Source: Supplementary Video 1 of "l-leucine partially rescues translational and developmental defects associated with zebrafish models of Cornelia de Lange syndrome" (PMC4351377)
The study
The authors inject 1- to 2-cell zebrafish embryos with morpholinos that lower the cohesin subunits Rad21 or Smc3, or the cohesin loader Nipbla/b, or with a random control morpholino. They raise the embryos in l-leucine, or in d-leucine as the inactive comparison, and examine protein synthesis, growth, cartilage, cell death and the heart.

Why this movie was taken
The paper cites its supplementary videos, as a group, for observation of the heartbeat, viewed at the gross level with a normal brightfield stereoscope. The file has no caption of its own and the frames carry no label, so the morpholino, the leucine treatment and the age of this embryo are not known; as the first file it may be a control, but this is unsure. One embryo is shown in a single panel, head downward, in transmitted light. No fluorescent marker is described. Frame interval, playback speed and scale are not given.

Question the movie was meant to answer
How does the heart beat in this embryo, and at what rate and regularity?

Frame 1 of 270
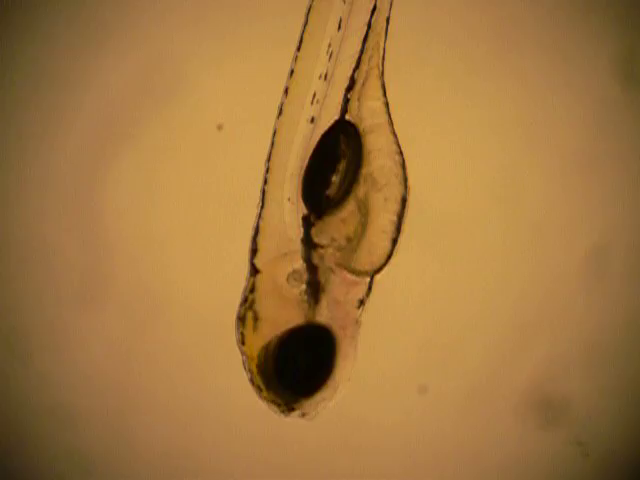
The heart of this zebrafish larva sits in the pericardial cavity, on the ventral side between the lower jaw and the front of the yolk. At this stage it normally has two working chambers: pacemaker cells at the venous inflow start each beat, the atrium contracts, conduction slows at the atrioventricular canal, and the ventricle then drives blood toward the gill arches. Cohesin and Nipbl shape gene expression during heart formation, and the study asks whether losing them harms growth and heart function, and whether l-leucine helps; this animal's treatment is unknown.

The larva lies on its side and looks well advanced. The eye is densely pigmented, the ear behind it is formed, and melanophores line the back, flank and yolk. The dark oval above the gut is most likely a gas-filled swim bladder, its gas refracting light away, which suggests about 4 to 5 days of development, although yolk remains. The trunk is straight, and the ventral outline ahead of the yolk does not balloon, so there is no obvious pericardial oedema. The faint pink tint there probably comes from haemoglobin in blood filling the heart. One frame cannot show contraction, so rate and rhythm are still open.

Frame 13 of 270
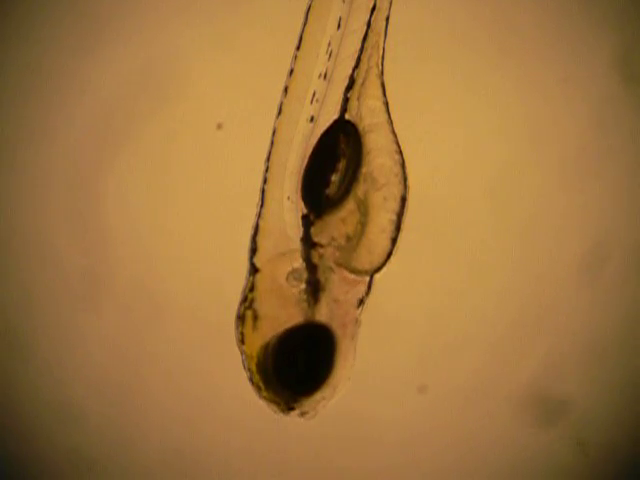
The heart of this larva completes one beat, and blood can be followed from atrium to ventricle. Haemoglobin tint builds in a band directly against the yolk front, where the atrium receives venous blood, until about frame 5. Within two frames it leaves that band and fills a second patch lying against the ventral body wall, slightly toward the jaw, which must be the ventricle. The ventricular patch holds through about frame 9 and has faded by frame 12, as the atrial band deepens again.

This is the normal order: the atrium contracts first, the ventricle fills from it, then ejects. The chamber walls are too thin to trace, so it is the blood inside that reports filling and emptying. In larvae of 3 and 5 days, excitation likewise passes from atrium to ventricle with a delay, so that the two alternate (PMC8771564). The trunk, jaw and ear stay still, so body movement does not produce the exchange. One beat gives no rate yet.

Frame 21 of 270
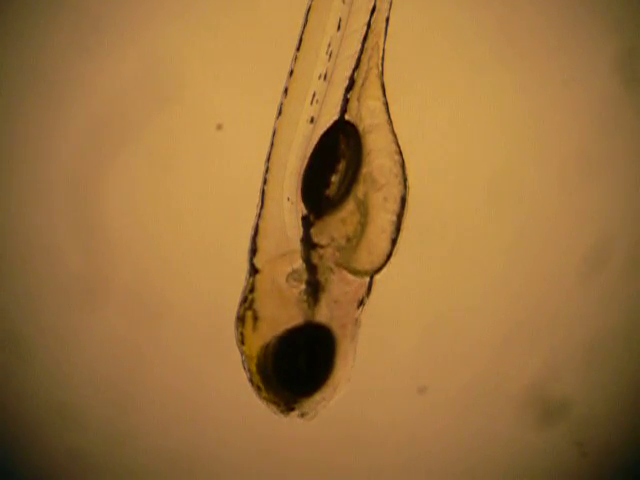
The heart beats a second time. The atrium has refilled against the yolk front by about frame 16, then gives up its blood, and the ventricle beside the ventral body wall is filled by about frame 18. By frame 21 the ventricle is already losing its tint while the atrial band begins to return.

The two ventricular fillings start about 12 frames apart. If the file plays at 30 frames a second this is about 2.5 beats a second, or 150 a minute; at 25 it would be nearer 125. Both fall within the 120 to 180 a minute quoted for zebrafish (PMC8533103), although the rate depends on temperature and anaesthesia. Two beats give one interval, so regularity cannot be judged yet. The larva itself stays at rest, and the pericardial outline does not swell.

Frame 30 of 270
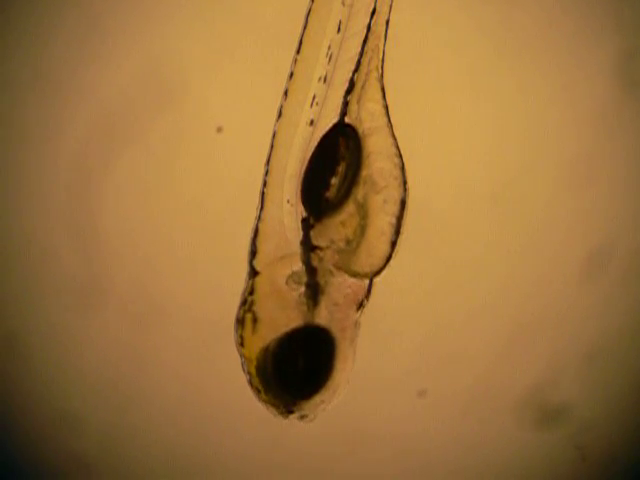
The ventricle finishes ejecting, the heart refills, and a third beat begins. The ventricular patch against the ventral body wall is drained by about frame 26. Meanwhile the atrial band at the yolk front deepens slowly until frame 28, as venous blood returns, and then empties abruptly into the ventricle around frame 29. At frame 30 the ventricle is filled again.

The contrast between slow atrial filling, over most of the cycle, and rapid transfer, in about two frames, fits passive venous return followed by active atrial contraction. In zebrafish, ventricular filling depends largely on that contraction (PMC8771564). The interval since the last filling is again close to 12 frames, so the first two intervals agree. The larva's slight displacement is shared by particles in the medium, so the whole view moved and neither muscle nor heart is involved.

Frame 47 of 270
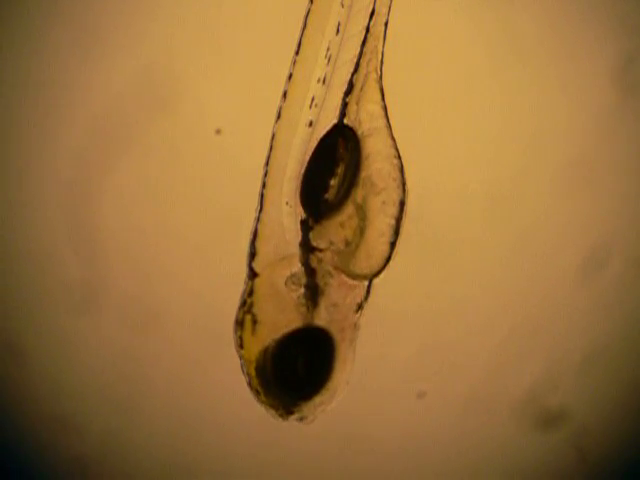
The heart keeps a steady beat: the ventricle filled at the start empties by about frame 36, then fills again around frame 41 and has largely emptied by frame 47. Between the two fillings the atrial band at the yolk front refills, and as the ventricle drains for the second time the band returns.

Each time the ventricle loses blood, faint tint appears a few frames later just beyond it, toward the jaw. That is where the bulbus arteriosus and ventral aorta should lie, so this is probably the ejected blood on its way to the gill arches; it is weaker than the chamber signals. The interval between ventricular fillings stays between 11 and 12 frames, so three successive intervals now agree. The trunk and eye stay still, and the jaw does not open and close, so breathing or swimming movements do not account for the tint changes.

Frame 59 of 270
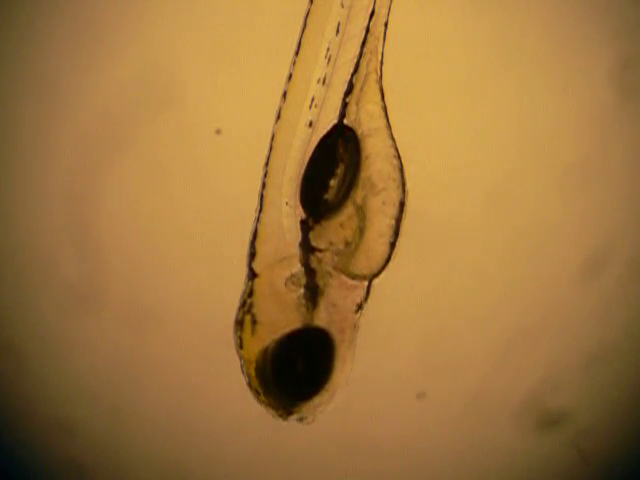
The heart makes another complete beat, and here the blood can be caught crossing between the chambers. The atrial band is full by about frame 50. At frames 51 and 52 its tint contracts into a small spot where the band meets the ventricle, so blood is being squeezed through the atrioventricular canal. The ventricle is full from about frame 53 to 55 and pale by frame 58, and the atrium is refilling at frame 59.

The brief pile-up at the canal, lasting a frame or two, is what a contraction sweeping toward the ventricle should produce. It also shows that the tint follows moving blood rather than fixed vessels or pigment. The refilled atrium and drained ventricle at the end make pooled, stagnant blood an unlikely explanation. The filling comes just under 12 frames after the last, so the rhythm is unchanged.

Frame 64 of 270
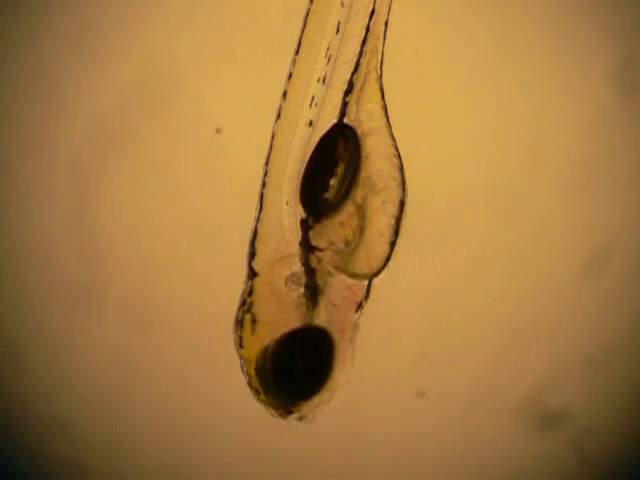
The atrium finishes filling and contracts, starting the next beat. Its blood band against the yolk front is deep from frame 59 to 63 while the ventricle, beside the ventral body wall, is pale. At frame 64 the band has broken up and tint has moved toward the ventricle, which is beginning to fill.

This stretch therefore covers late filling and the start of atrial systole, rather than a refilling of the ventricle alone. The rapid change in the final frame, after several frames of little change, is what an actively contracting atrium gives. The contraction arrives about 11 frames after the previous one, which is where the established rhythm predicts it to within a frame. The trunk, jaw and yolk stay still.

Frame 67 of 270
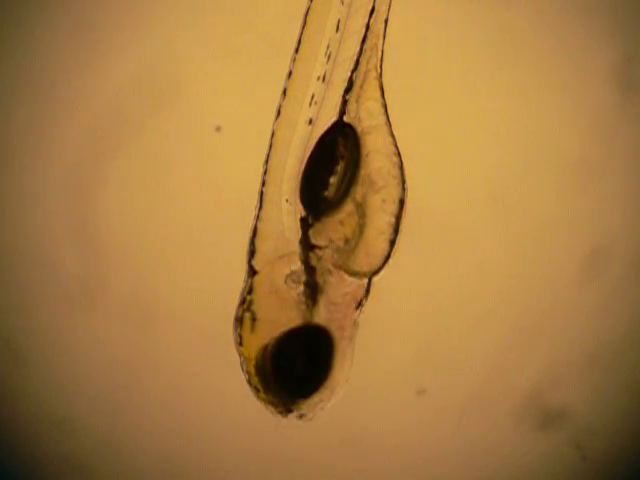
The ventricle receives the atrial blood and begins to eject it. Tint fills the patch beside the ventral body wall at frames 65 and 66, while the band against the yolk front has gone, so the atrium is empty. By frame 67 the ventricular tint is starting to weaken.

The two chambers change in opposite directions, as they must if the same blood passes from one to the other. Emptying of the atrium without a rise of tint back toward the venous side also gives no hint of strong backflow, although this contrast could not exclude a small leak. The three frames cover only one phase of a beat, about a quarter of the cycle, so they add nothing to the rate. The head, ear and eye keep their form, and the larva stays at rest.

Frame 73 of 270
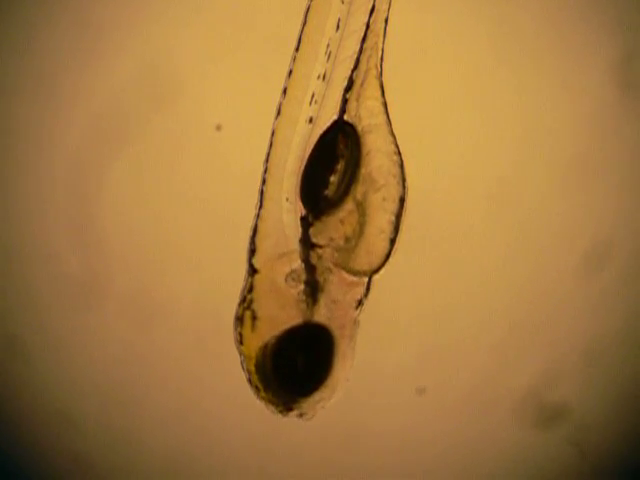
The ventricle completes its ejection and the atrium refills. Ventricular tint beside the ventral body wall falls away by about frame 70, and tint toward the jaw is strongest around frames 68 and 69, consistent with blood entering the outflow tract. Over the same frames the band against the yolk front returns and is well filled by frame 73.

This is diastole for the atrium: venous blood collects ahead of the next contraction, which has not yet begun. The gut beside the yolk keeps its shape. In larvae of 4 to 7 days, slow gut movements run at about 1.4 to 1.7 cycles a minute (PMC8821699), far slower than the heart, so a still gut over so few frames is expected. The head, ear and eye hold their form, and the jaw does not open.

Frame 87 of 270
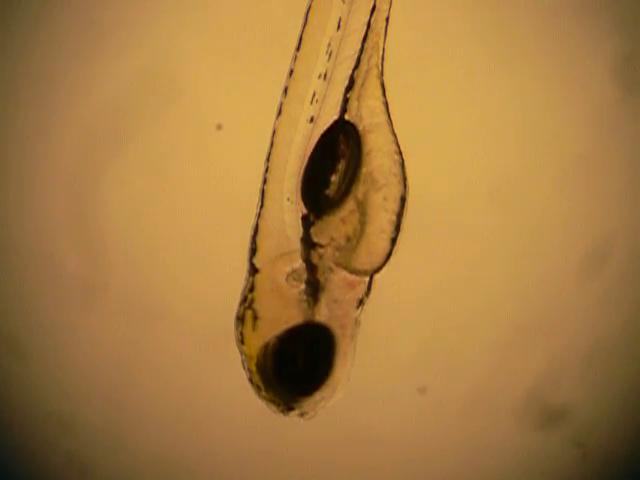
The heart makes one full beat and starts another. The atrium empties at frame 75 and the ventricle is full at about frame 77, then drains over the next few frames. The atrial band against the yolk front refills gradually until frame 86, and at frame 87 it is emptying into the ventricle again.

The two fillings start just under 12 frames apart, so the rhythm established over the earlier beats continues without a missed or extra beat. Every atrial emptying is followed by ventricular filling, so conduction through the atrioventricular canal is one to one. A partial block, as when some atrial beats fail to reach the ventricle, would leave an atrial emptying without a ventricular partner, and none is seen. The pericardial outline does not swell, and the trunk and jaw stay still.

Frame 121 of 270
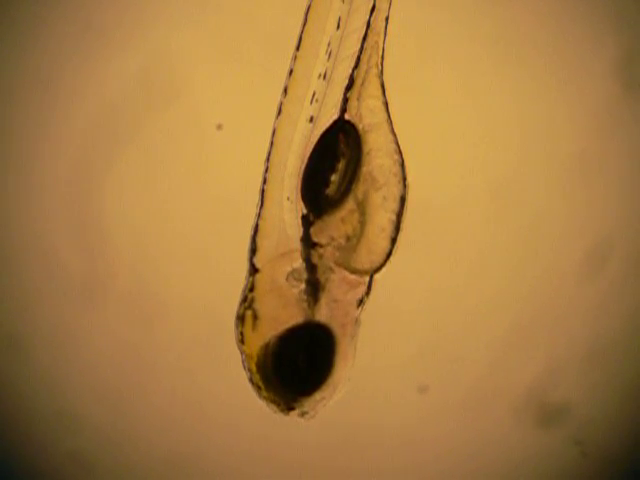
The heart beats steadily through this longer stretch. The ventricle, beside the ventral body wall, fills at about frames 88, 99 and 111, and each time the atrium empties just before and then refills against the yolk front. At frame 121 the atrium is full once more and the next contraction is due.

The fillings are separated by 11.4 and 11.8 frames, a difference smaller than the one-frame spacing of the movie, so the rhythm is regular as far as these frames can resolve. At 30 frames a second the rate would be about 155 a minute; at 25, about 130. Sampling the movie coarsely, every half-cycle, would blur this alternation, but the consecutive frames show it plainly. The yolk front and pericardial outline hold their form, and the larva stays at rest.

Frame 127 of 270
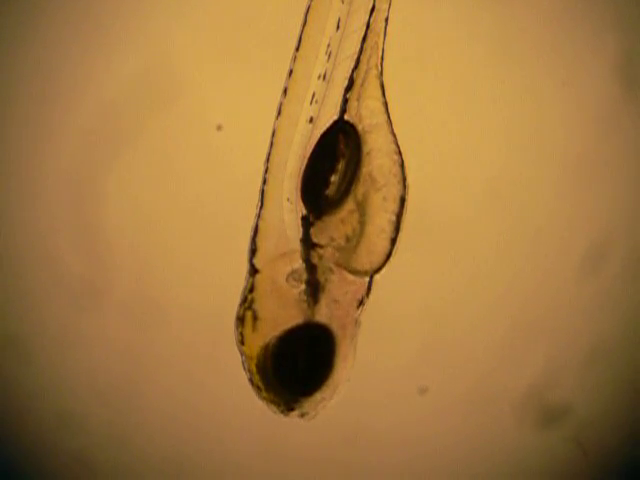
The heart passes from a full atrium to an emptying ventricle within these seven frames. The band against the yolk front is deep at frames 121 and 122. At frame 123 it has gone and the patch beside the ventral body wall is filled, staying so through about frame 125. By frame 127 the ventricle is losing its tint and the tissue toward the jaw gains some, as ejected blood would give.

The transfer takes one or two frames, roughly a tenth of a second or less at ordinary video speed, while the ventricle takes longer to empty. A fast handover and a slower ejection fit a ventricle that ejects through a narrow outflow into the gill circulation, though the blurred boundary of the tint prevents exact timing. Atrial emptying and ventricular filling are paired, so the order is atrium first.

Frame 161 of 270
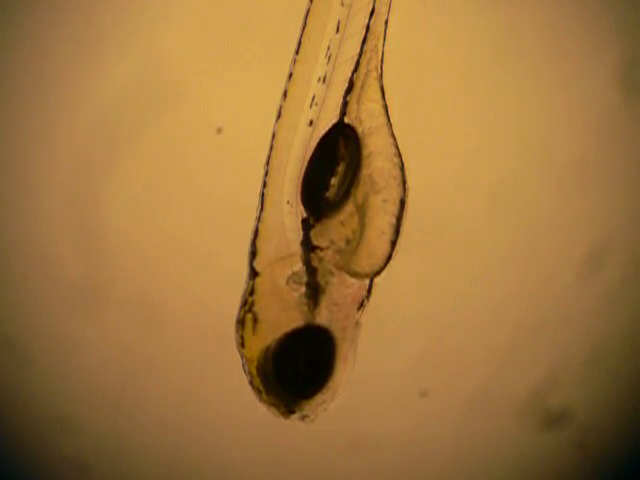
The heart beats on at the same pace, moving blood repeatedly between its two chambers. The ventricle fills at about frames 134, 146 and 158, each time after the atrial band at the yolk front has deepened and then emptied. At frame 161 the last of these fillings is still visible beside the ventral body wall but is beginning to drain.

The shift of tint between the yolk front and the ventral body wall is thus real blood movement, atrium to ventricle and then out. Successive fillings are 11.7, 11.4 and 12.0 frames apart, so no beat is missed and the rhythm is regular within the movie's one-frame resolution. The slight displacement is shared with particles in the medium, so the larva is still at rest. The pericardial outline does not swell, as it might if the heart were failing to clear fluid.

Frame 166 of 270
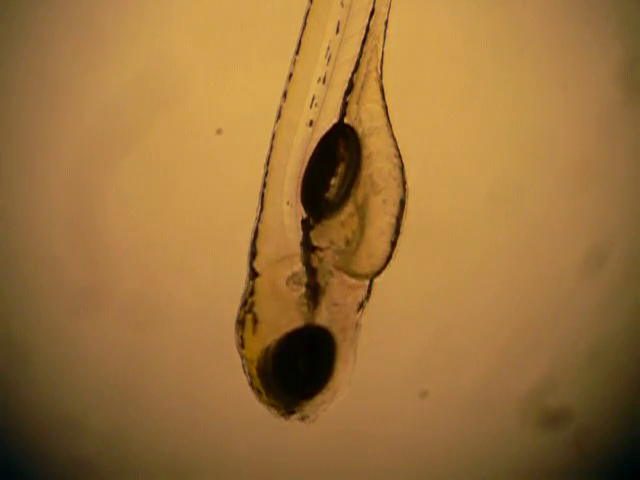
The ventricle ejects its blood while the atrium refills. Tint beside the ventral body wall fades from frame 161 to about frame 164. Tint just beyond it, toward the jaw, is strongest around frame 163, where the outflow tract should lie. By frame 166 the band against the yolk front has deepened again as venous blood returns.

The fading is therefore ventricular systole, and the paired change is in the outflow and the atrium. No new contraction starts in these frames, as expected, because they cover less than half a cycle. The ventricle becomes as pale as before its filling, so most of the visible blood leaves with each beat, although blood tint cannot give an ejection fraction. The trunk and jaw stay still.

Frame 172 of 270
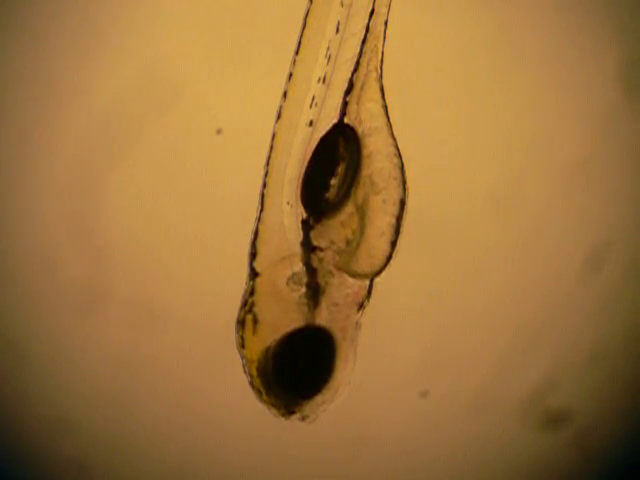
The atrium finishes filling, contracts, and loads the ventricle. Its band against the yolk front is deep through frame 168, then gathers at frame 169 into a small spot near the junction with the ventricle. At frames 170 and 171 the ventricle beside the ventral body wall is filled and the atrial band has gone; at frame 172 the ventricle is just starting to drain.

The spot again marks blood squeezed through the atrioventricular canal, as in an earlier beat, so the sequence repeats in detail. There is one beat here rather than two: tint first in the atrium and, about three frames later, in the ventricle belongs to the same contraction. This filling starts just under 12 frames after the previous one, so the rhythm is unchanged. The yolk front, jaw and pericardial outline keep their form.

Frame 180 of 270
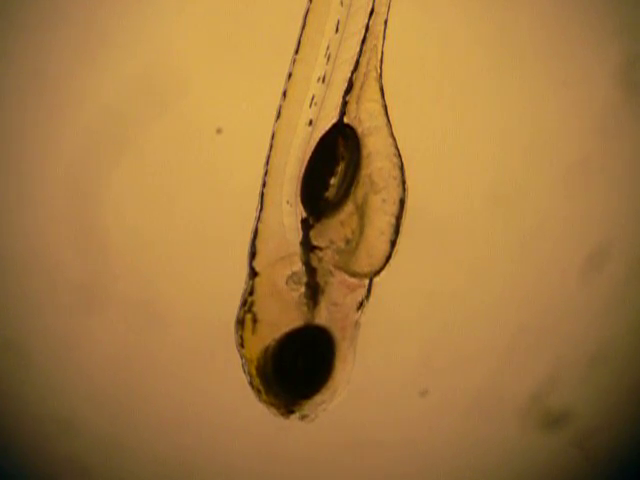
The ventricle empties and the atrium fills for the next beat. Tint beside the ventral body wall has drained by about frame 175, with some appearing toward the jaw at about the same time. The band against the yolk front then builds steadily and is deep at frame 180, just short of the next contraction.

The steady build fits venous return filling a relaxed atrium, which takes most of the cycle. The filled ventricle seen just before spanned roughly a third of the eye's width. In other larvae of this age the eye is about 0.3 mm across, so this would be about 0.1 mm, the size expected of a normal ventricle. The thin myocardium itself stays indistinct under jaw and body-wall tissue, so the blood gives a better measure of the beat than the walls do. The larva stays at rest.

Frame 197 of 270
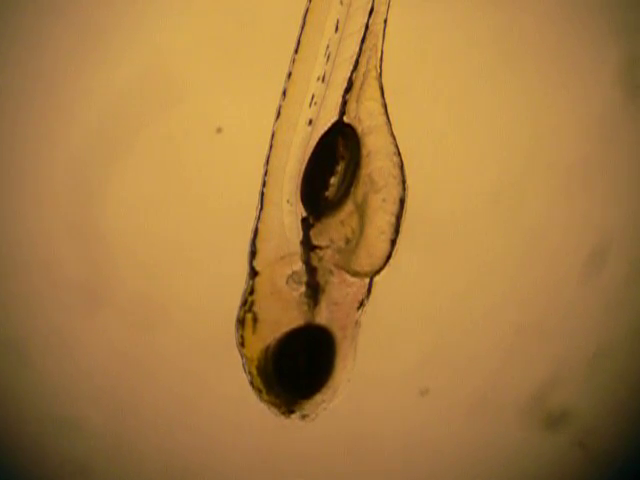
The heart makes two beats. The atrium, full at the start, empties at frame 181 into the ventricle, which drains and then fills again around frame 193 after the atrium has refilled. At frame 197 the ventricle is emptying and tint lies more toward the jaw, where the outflow tract should be.

Blood therefore moves from the yolk front to the ventral body wall and on toward the jaw, twice, in the normal order. The strengthening near the yolk late in the first cycle is the atrium refilling, not a reversal. The two fillings start 11.6 frames apart, in step with all earlier intervals. The yolk front and pericardial outline hold their form, and the trunk, eye and jaw stay still, so nothing but the heart is moving.

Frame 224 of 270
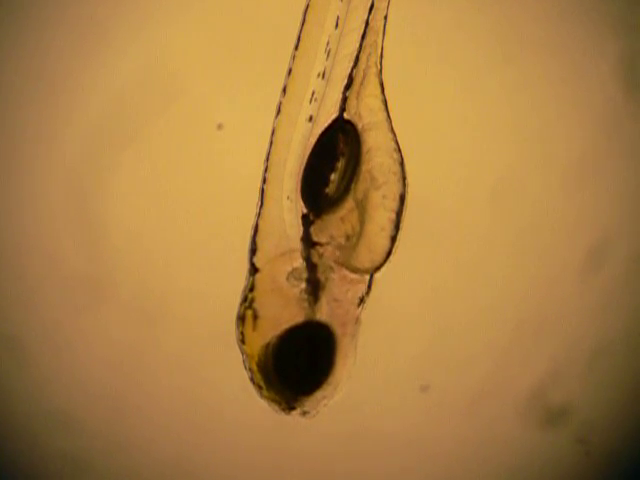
The heart makes two more beats. The ventricle beside the ventral body wall is filled around frames 206 and 218, each time just after the atrial band at the yolk front has deepened and emptied. By frame 224 the ventricle is pale and the atrium is refilling.

The chamber filling twice beside the ventral body wall is the ventricle, because blood reaches it only after leaving the yolk-side chamber and then appears toward the jaw. The fillings start 11.7 frames apart, the same spacing as in the earlier beats. At 30 frames a second this is about 154 a minute, and at 25 about 128. The atrial and ventricular rates match, so no atrial beat is being dropped. The slight displacement is shared with particles in the medium, so the larva is at rest.

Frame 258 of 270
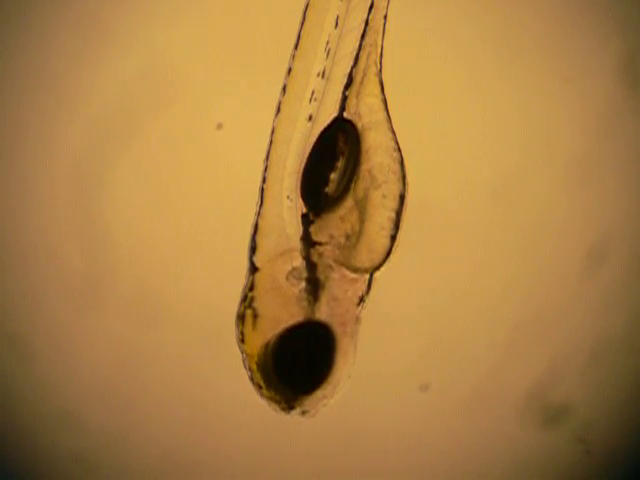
The heart continues at the same rate, with the ventricle filling at about frames 228, 239 and 251. Before each filling the atrial band at the yolk front deepens and then empties, and afterward faint tint appears toward the jaw. At frame 258 the ventricle is pale and the atrium is refilling. The intervals are all between 11.5 and 11.8 frames, so the rhythm is still regular.

The body agrees with a working pump. In other zebrafish, lasting heart failure usually brings pericardial oedema and often an uninflated swim bladder, even though diffusion keeps the animal alive for some days. This larva has no obvious oedema, its swim bladder appears gas-filled, and its heart passes blood forward with every beat. How much blood it pumps is not measured here, so a mildly reduced output could still go unnoticed.

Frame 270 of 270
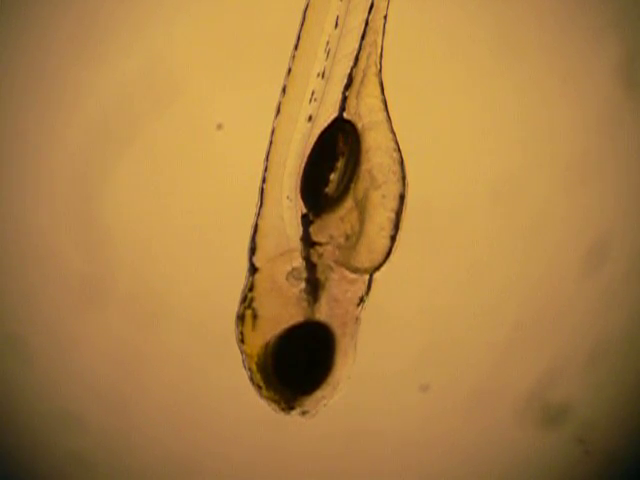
The larva's heart completes one last beat. The atrium fills against the yolk front to frame 262, its blood crosses at frame 263, and the ventricle beside the ventral body wall is filled from about frame 264 to 267. By frame 270 the ventricle has drained and the atrium is refilling.

Across the movie this makes 23 beats, spaced 11.7 frames apart on average and never by less than 11.3 or more than 12.0. Every atrial emptying is followed by ventricular filling. The heartbeat is therefore regular, with one-to-one conduction and no pause. At 30 frames a second the rate would be about 154 a minute, but the true recording speed is not given. A normal rhythm alone cannot assign this larva to control, cohesin-depleted or leucine-treated animals, since a mild effect on rate would need labelled siblings filmed under the same conditions.

